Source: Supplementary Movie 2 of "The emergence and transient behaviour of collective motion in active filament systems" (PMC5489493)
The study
The authors use a cell-free motility assay made of purified rabbit skeletal muscle proteins. Actin filaments lie on a coverslip coated with the myosin fragment HMM (heavy meromyosin), which pushes them along the surface once ATP is added. The authors vary filament density and film how filaments move and collide.

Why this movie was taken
It follows individual filaments in a dense sample that contains groups of filaments the authors call clusters. It is a single fluorescence view. Bright lines are filaments labelled with Alexa Fluor 488 phalloidin; in the high-density experiments most filaments are unlabelled and therefore invisible. Open squares and open circles are drawn on by the authors and leave tracks running from blue towards red; the colour scale is not explained but probably shows time. The filament density, labelling ratio and frame interval of this movie are not stated, and no clock is visible. The white scale bar has no printed length; a related still figure uses 30 µm, so that value is likely but not confirmed.

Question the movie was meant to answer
How do individual filaments move in relation to a cluster over time?

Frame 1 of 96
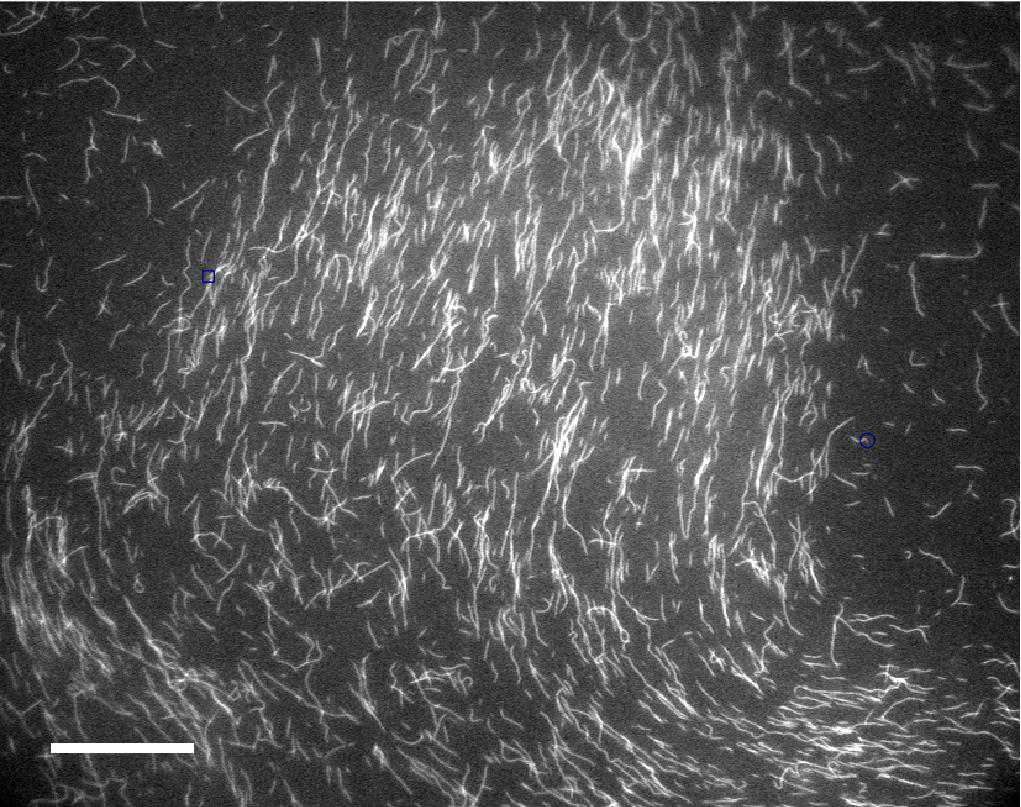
Actin filaments here have already sorted into a dense, aligned cluster surrounded by sparse, disordered neighbours. Each filament is a polar polymer, stabilised by phalloidin so it should neither grow nor shrink appreciably. HMM heads fixed to the glass bind it, hydrolyse ATP and step toward its barbed end, so the filament slides with its pointed end leading. HMM supplies propulsion but no preferred direction across the surface; in other motility assays, order at high density arises from collisions that slightly reorient filaments, and thermal bending of the leading tip works against it.

Through the central cluster, most filaments lie nearly parallel, though crossed and hooked ones persist inside it. Along its lower border the shared axis bends, joining a second aligned stream that runs almost perpendicular at one corner. Filaments on both flanks are fewer and point in many directions. If unlabelled filaments are present, the true crowding is higher than it looks.

A still image shows the axis but not the polarity, so filaments may travel together or in opposite directions. The authors mark one filament at the cluster's edge and another just outside the opposite side, and following them should test whether filaments join, leave or remain with the cluster.

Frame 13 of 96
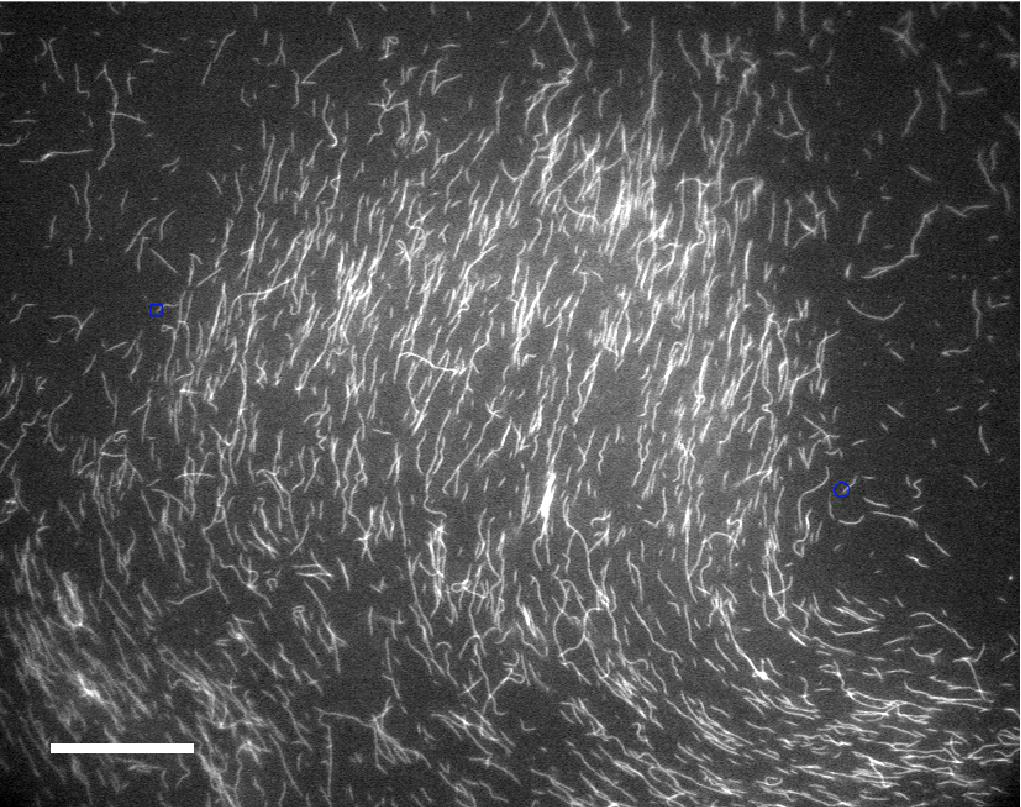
The cluster advances as a polar group: almost all filaments that can be followed inside it slide the same way along their shared axis, toward the lower border, so their pointed ends must mostly face that way. In the sparse flanks headings are close to random. The cluster's dense patches and bright central bundle shift together by about 10 µm if the bar is 30 µm, and the trailing upper part thins as filaments move on.

The two marked filaments cover about 13 µm, and short filaments slide equally fast inside and outside the cluster, so membership seems to change direction more than speed, as expected if HMM alone drives each filament. One marked filament slants outward, crosses filaments at the edge without turning into their axis, and now lies just outside the cluster, while the other slants inward and reaches the opposite edge. The boundary therefore looks permeable.

A long filament lying across the flow slides tip-first along its own length, its tip advancing about 9 µm, while aligned neighbours stream past it. They do not carry it downstream with them, which argues against rigid crosslinking; probably weak, repeated collisions maintain the alignment. Toward the lower corner, filaments now form a more continuous curve into the side stream.

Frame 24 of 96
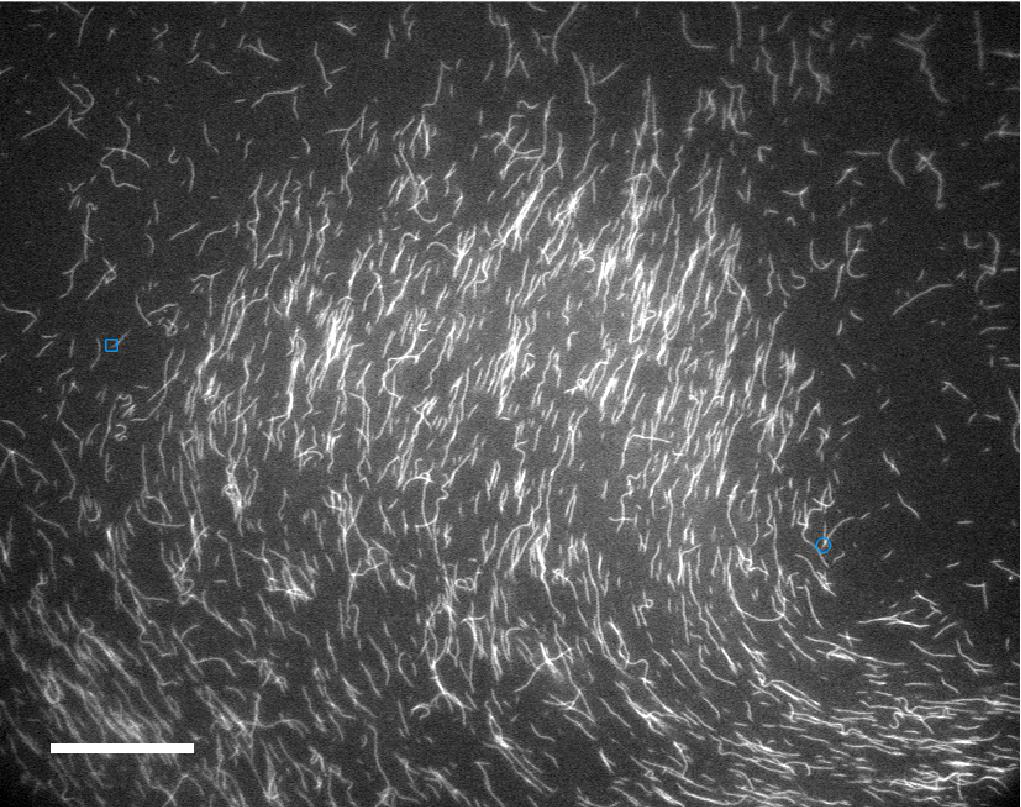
The cluster keeps its polar flow while its membership changes, consistent with alignment by repeated weak collisions. Its dense patches advance by about 9–10 µm if the bar is 30 µm, close to the earlier pace, so HMM propulsion appears steady. The two marked filaments each cover about 12 µm but part in fate. The one that slanted inward meets longer filaments lying across its path at the edge; as it crosses them it swings by roughly 50° and then runs almost parallel to its neighbours, as if joining. The contact is visible, but that it caused the turn is an inference. The other moves further into sparse surroundings, where it meets few filaments and largely keeps its heading.

Within the cluster, the long transverse filament keeps sliding along its own axis at about the normal pace. Its leading end turns into the flow and the body follows through the same bend. The tip probably sets the path, nudged by passing filaments. A second filament still lies across the stream, so alignment is gradual. The bright central bundle loosens as it advances, which further argues against permanent crosslinks.

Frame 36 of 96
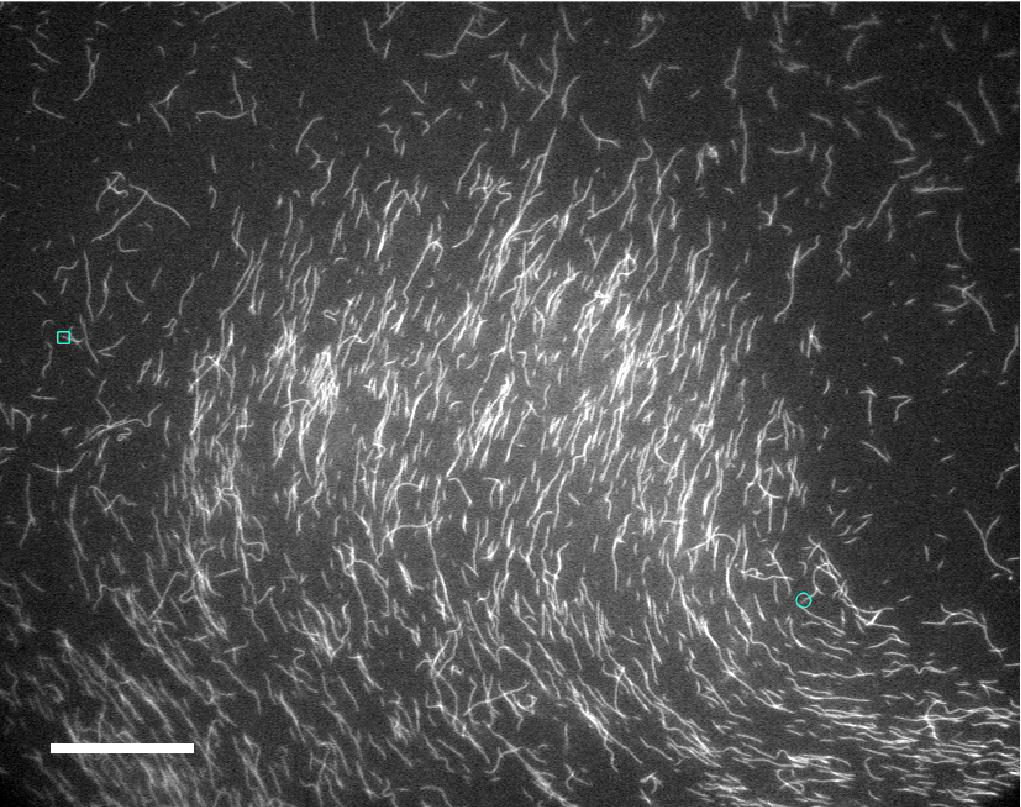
Encounters with other filaments accompany turns of both marked filaments, one in sparse surroundings and one at the crowded edge, though HMM propels both at nearly the same pace. They cover about 12 and 14 µm along their paths if the bar is 30 µm, against roughly 10 µm for the cluster's dense patches. The departed filament slides away until a long filament moving down the field reaches its tip; just then it swings upward, slips past beside that filament for a few frames, meets a small hooked one and heads outward again. The timing makes a chance collision the likelier cause of the turn, although thermal bending of the leading tip may have contributed. Its earlier heading therefore lasted only until it met another filament.

The other filament first follows the edge, then runs into a knot of crossing filaments there and slants inward, almost at right angles to neighbours curving into the side stream. Contact can evidently accompany a turn away from the local axis as well as toward it, so "joining" looks provisional.

Inside, another crossed filament slides across the flow and its leading end starts to bend downstream, again suggesting tip-led alignment. The trailing border follows the cluster forward, leaving sparse, disordered filaments behind, so the polar order travels with the moving group.

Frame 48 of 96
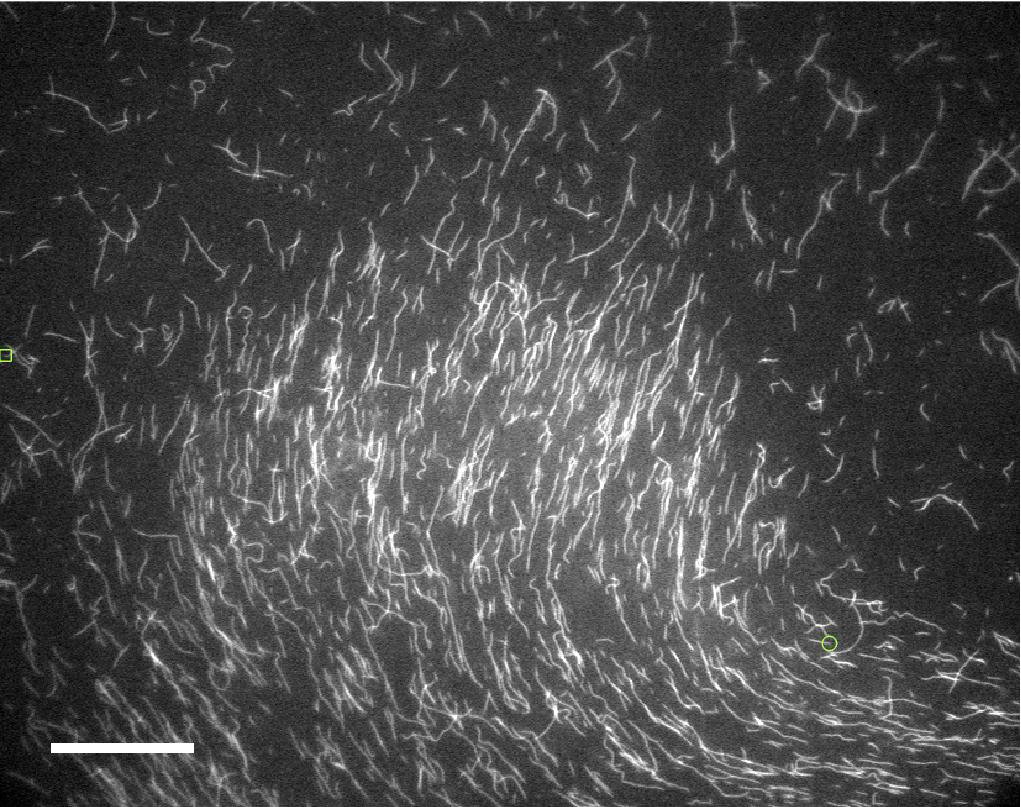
The marked filament at the cluster's edge becomes aligned with the curved flow into the side stream. It first heads inward, then turns through roughly a right angle or more in two steps: one as its tip meets filaments crossing its path, the next as it comes among filaments already running outward. Repeated glancing collisions on its flexible leading tip probably caused the turn, though chance tip bending remains possible. The departed filament continues through sparse surroundings to the edge of the view without rejoining. Each covers about 13 µm if the bar is 30 µm, as do short filaments elsewhere, while the cluster's dense patches advance about 10 µm; the two fates therefore still differ by heading rather than speed.

The trailing border also advances, but a hooked tangle there stays almost in place while aligned filaments stream past. Its filaments are probably snagged on defective HMM heads or on one another, so their driven ends buckle. The flow continues around this local obstruction, which argues that the cluster is not mechanically linked as one sheet.

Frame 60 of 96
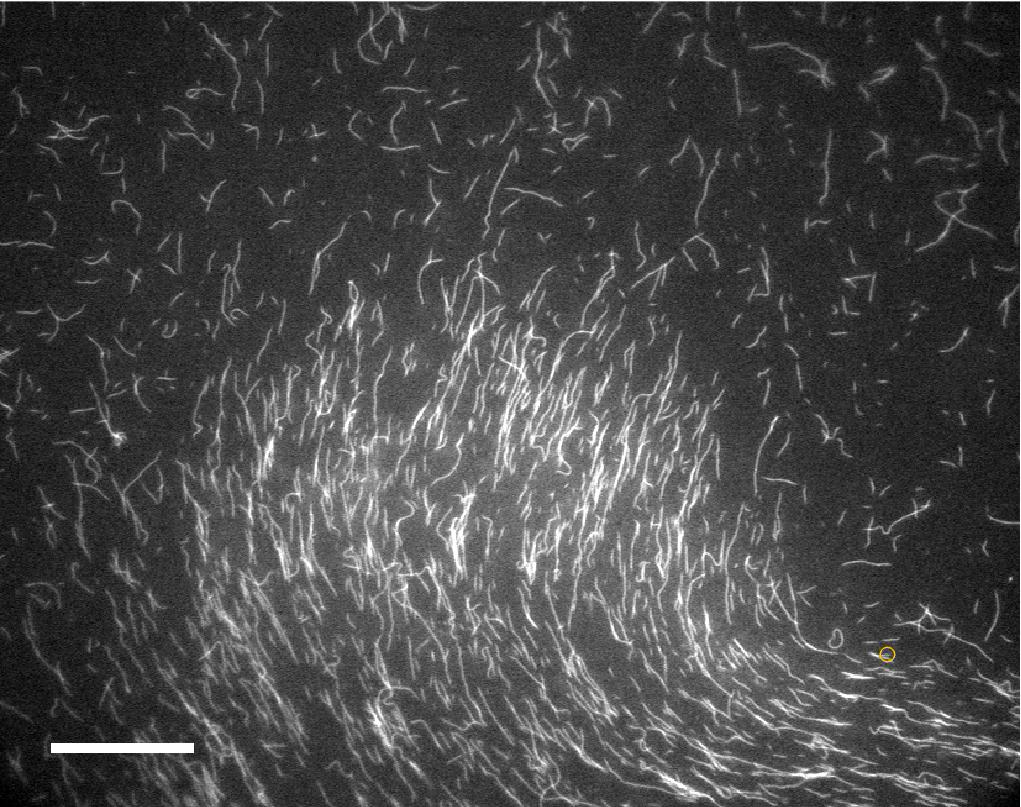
The marked filament at the bend now holds the heading it gained by turning: over this interval it slides about 58 pixels outward, nearly straight and parallel to its side-stream neighbours. An unaided wander would probably have drifted again, so this persistence supports the idea that collisions with neighbours are steering it, though one filament cannot prove it. Its pace still matches the cluster, whose central bundle advances about 50 pixels. The departed filament has left the view, so its later fate is unknown.

At the trailing border, the hooked tangle travels forward with the flow and partly unfolds, so its hold-up was temporary, not a lasting snag. A long filament behind the cluster also slides toward it, and its hooked rear straightens, as expected if the body follows the path of a motor-driven tip. The sparse zone left behind stays disordered, and the flanks remain fairly sharp, so order persists mainly where filaments are crowded.

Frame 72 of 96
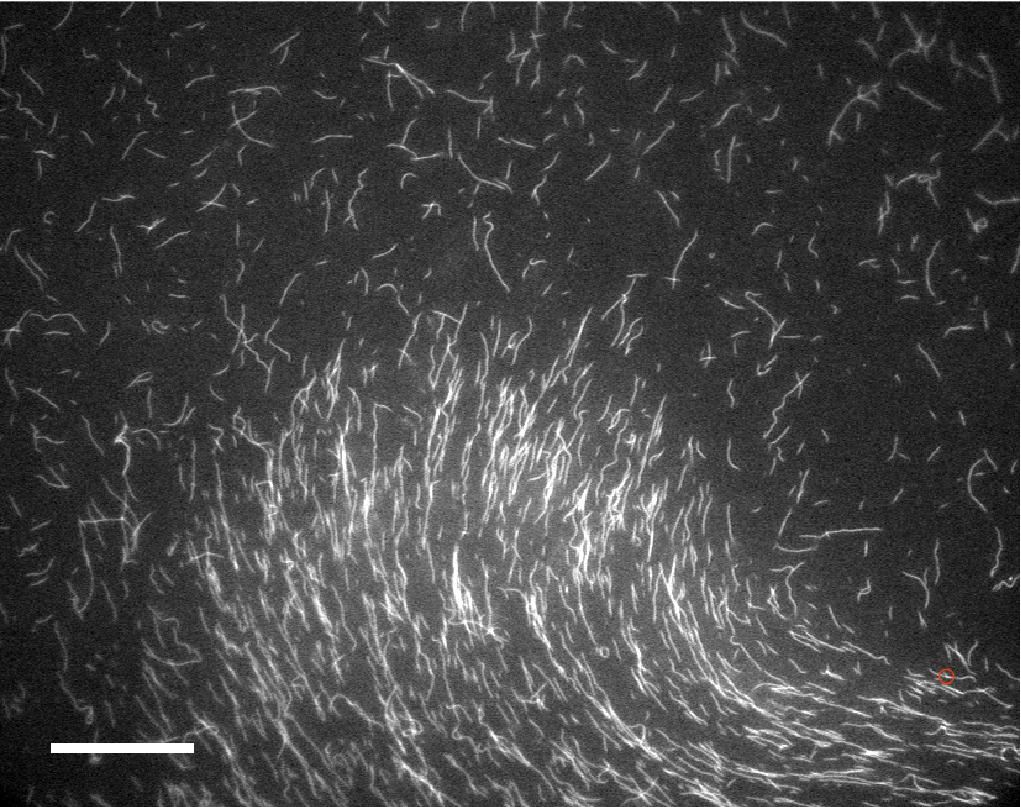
The bend works more like a standing track than a feature carried along by the filaments. The cluster's dense bundles advance about 11 µm if the bar is 30 µm, yet the curve into the side stream stays in nearly the same place. Successive filaments are probably steered there by those already turning, some perhaps unlabelled, while HMM keeps supplying only propulsion.

The marked filament slides another 13 µm or so toward the edge of the view, at an even average pace, tilting only slightly with the side stream. That is consistent with guidance by neighbours, although a few filaments beside it still cross the stream.

Inside the cluster, a filament comes to lie across the front of the bright central bundle midway through the interval. The bundle's front then nearly stops and splays against it while its rear keeps sliding in, so the bundle shortens. The bundle beside it loosens as it advances, so such groupings look temporary. On the flank away from the bend, a bright kink barely moves, probably because inactive HMM heads hold a filament there. The trailing border moves forward with the cluster, leaving disordered filaments behind.

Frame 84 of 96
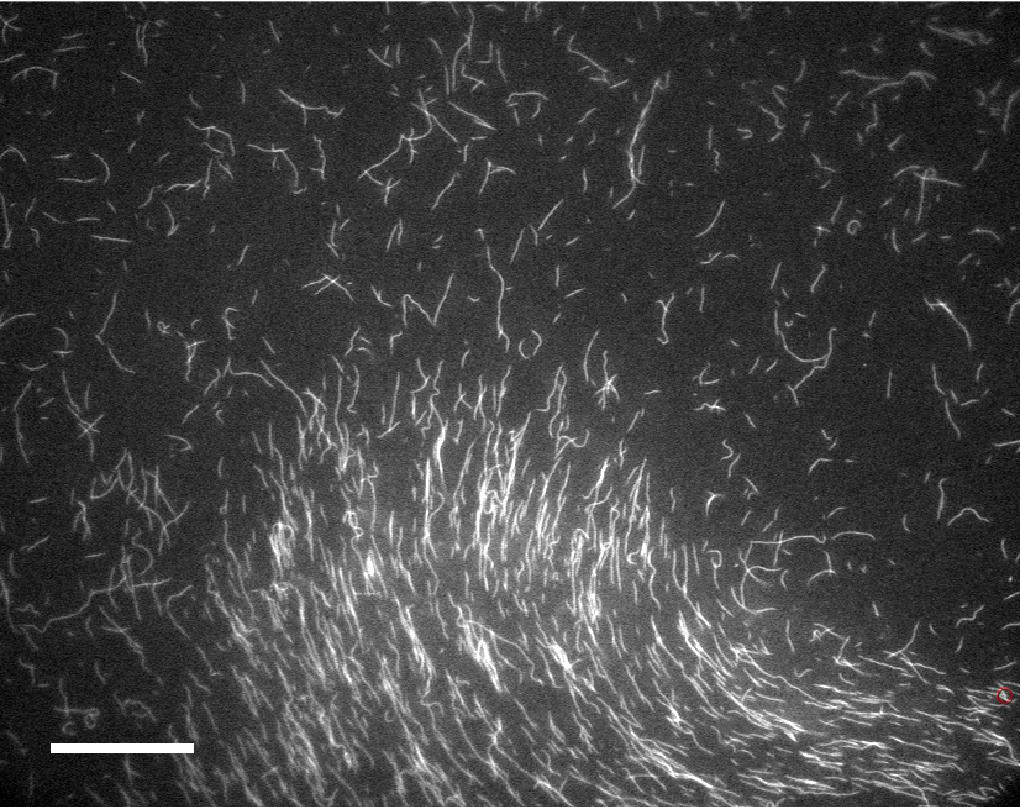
The cluster keeps flowing past the internal jam, which now clears. Where filaments lie across the front of the central bundle, the bundle's leading end barely advances at first while its rear catches up, so it shortens further into a splayed tangle. It then moves on and lengthens again, as a long crossing filament slides out along its own axis with its tip slanting downstream. Each filament has its own HMM drive, so those behind probably kept sliding until the obstacle turned or slipped free. The neighbouring bundle advances roughly 9 µm, if the bar is 30 µm, without such a pause, again arguing against rigid coupling.

The marked filament travels about 13 µm almost to the edge of the view, still roughly parallel to the side stream. Its average pace is unchanged; a slower spell in the last few frames is no larger than earlier fluctuations, so it gives no sign that HMM propulsion is failing. The bend persists while the trailing border follows the flow, with several looped filaments near it. There, fewer neighbours probably leave bending less corrected. The flank kink has dispersed into disordered filaments, so any hold there was temporary.

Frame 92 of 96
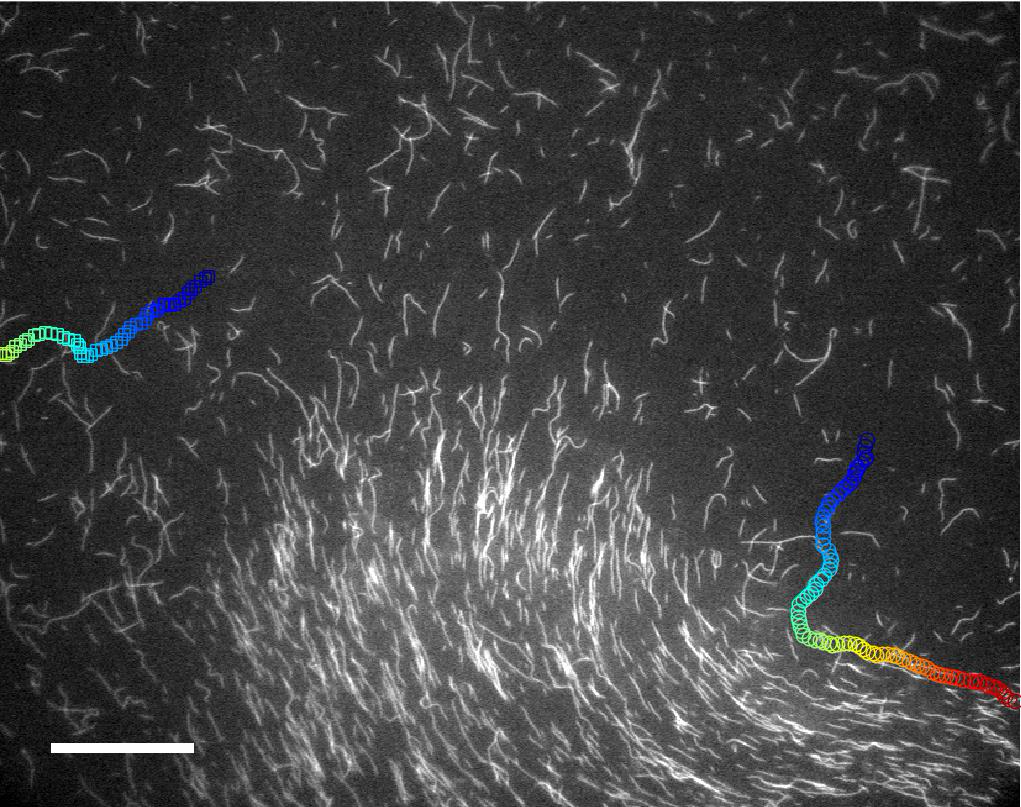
Individual filaments exchange with the cluster while HMM drives them at similar speeds, and the completed tracks now show this. Filaments make only two more small advances after the previous frame, about 2 µm in all if the bar is 30 µm, then the movie holds its last picture for the tracks, so this pause is not a motor stall. The marked filament makes those last advances at its full pace, so its slower spell did not last.

The departed filament followed roughly 50 µm of path before leaving the view around mid-movie, and the other roughly 95 µm over nearly the whole movie. Both average about 1.1 µm per frame, like short filaments throughout the field, sparse or dense; the cluster's dense bundles advance slightly less, about 0.9 µm per frame. Crowding therefore appears to affect heading far more than propulsion. The departed filament's track kinks where it met a passing filament and bends among sparse neighbours, whereas the other wavers, turns through about a right angle at the bend, then runs nearly straight in the side stream, probably guided by repeated collisions.

Two tracks show that exchange is possible, not how often it happens.

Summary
HMM heads fixed to the glass hydrolyse ATP and push each actin filament with its pointed end leading. Propulsion sets no direction, so shared order probably comes from repeated collisions that nudge flexible leading tips. A dense aligned cluster was already present at frame 1. By frame 13 it was clearly polar, with almost all filaments sliding the same way toward a bend, while headings in the sparse flanks were close to random. If the bar is 30 µm, short filaments slid about 1 µm per frame everywhere and the cluster's dense bundles about 0.9 µm, until the picture was held from frame 86. The cluster left sparse, disordered filaments behind its trailing border.

Membership changed meanwhile. One marked filament left the edge by frame 13 and exited the view around frame 48. The other approached the opposite edge, turned at the bend between frames 36 and 48, then ran with the side stream. Crossed filaments slid across the flow at about the normal pace and turned downstream tip first (frames 1–36), a tangle loosened (frames 48–60) and a jam formed and cleared (frames 66–84). These events argue against a permanently crosslinked sheet. Real times are unknown because the frame interval is not given.

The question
The movie answers this partly. Individual filaments exchange with a moving cluster: one slides out of its edge (frames 1–24), then travels among sparse neighbours and is deflected as it meets a passing filament (24–48), while another comes in from outside, follows the edge, turns through about a right angle and stays with the aligned side stream (36–84). The frame 92 tracks show both paths. Both average about 1.1 µm per frame, like short filaments inside and outside the cluster, so membership affects heading more than speed. Several of their turns coincide with visible contacts, but contact sometimes turned a filament away from the local axis (24–36) and sometimes toward it (13–24, 36–48). The second filament joined the curved border rather than the cluster's core. Two chosen filaments cannot give exchange rates, and collisions with unlabelled filaments, if present, would be invisible.

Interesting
1. The bend stays nearly in place while filaments pass through it (clearest in frames 48–72). Filaments already turning may steer those arriving, or the surface may guide them. I am fairly sure of the persistence, not the cause. Mapping HMM activity and filming the same area after replacing the filaments would separate these.

2. Order falls away sharply at the trailing border, although filaments there move at a similar pace. Nearby filaments share almost no common heading in sparse regions but agree closely in dense ones. Alignment may need a threshold local density; other actin motility assays also become polar as density rises (PMC7749307). I am fairly sure of the link in this field, less so of a threshold, because unlabelled filaments could hide the true density. Fully labelled samples would let local order be plotted against density.

3. Crossed filaments turn leading end first, with the body following (frames 13–36), and a central bundle jams before releasing (66–84). The free tip may be where collisions steer a filament, while blocked tips let motor-driven rears pile up. I am moderately sure for these few cases. Sparse two-colour labelling with fast imaging, varying filament length and HMM density, would test how tip flexibility sets turning and jamming.

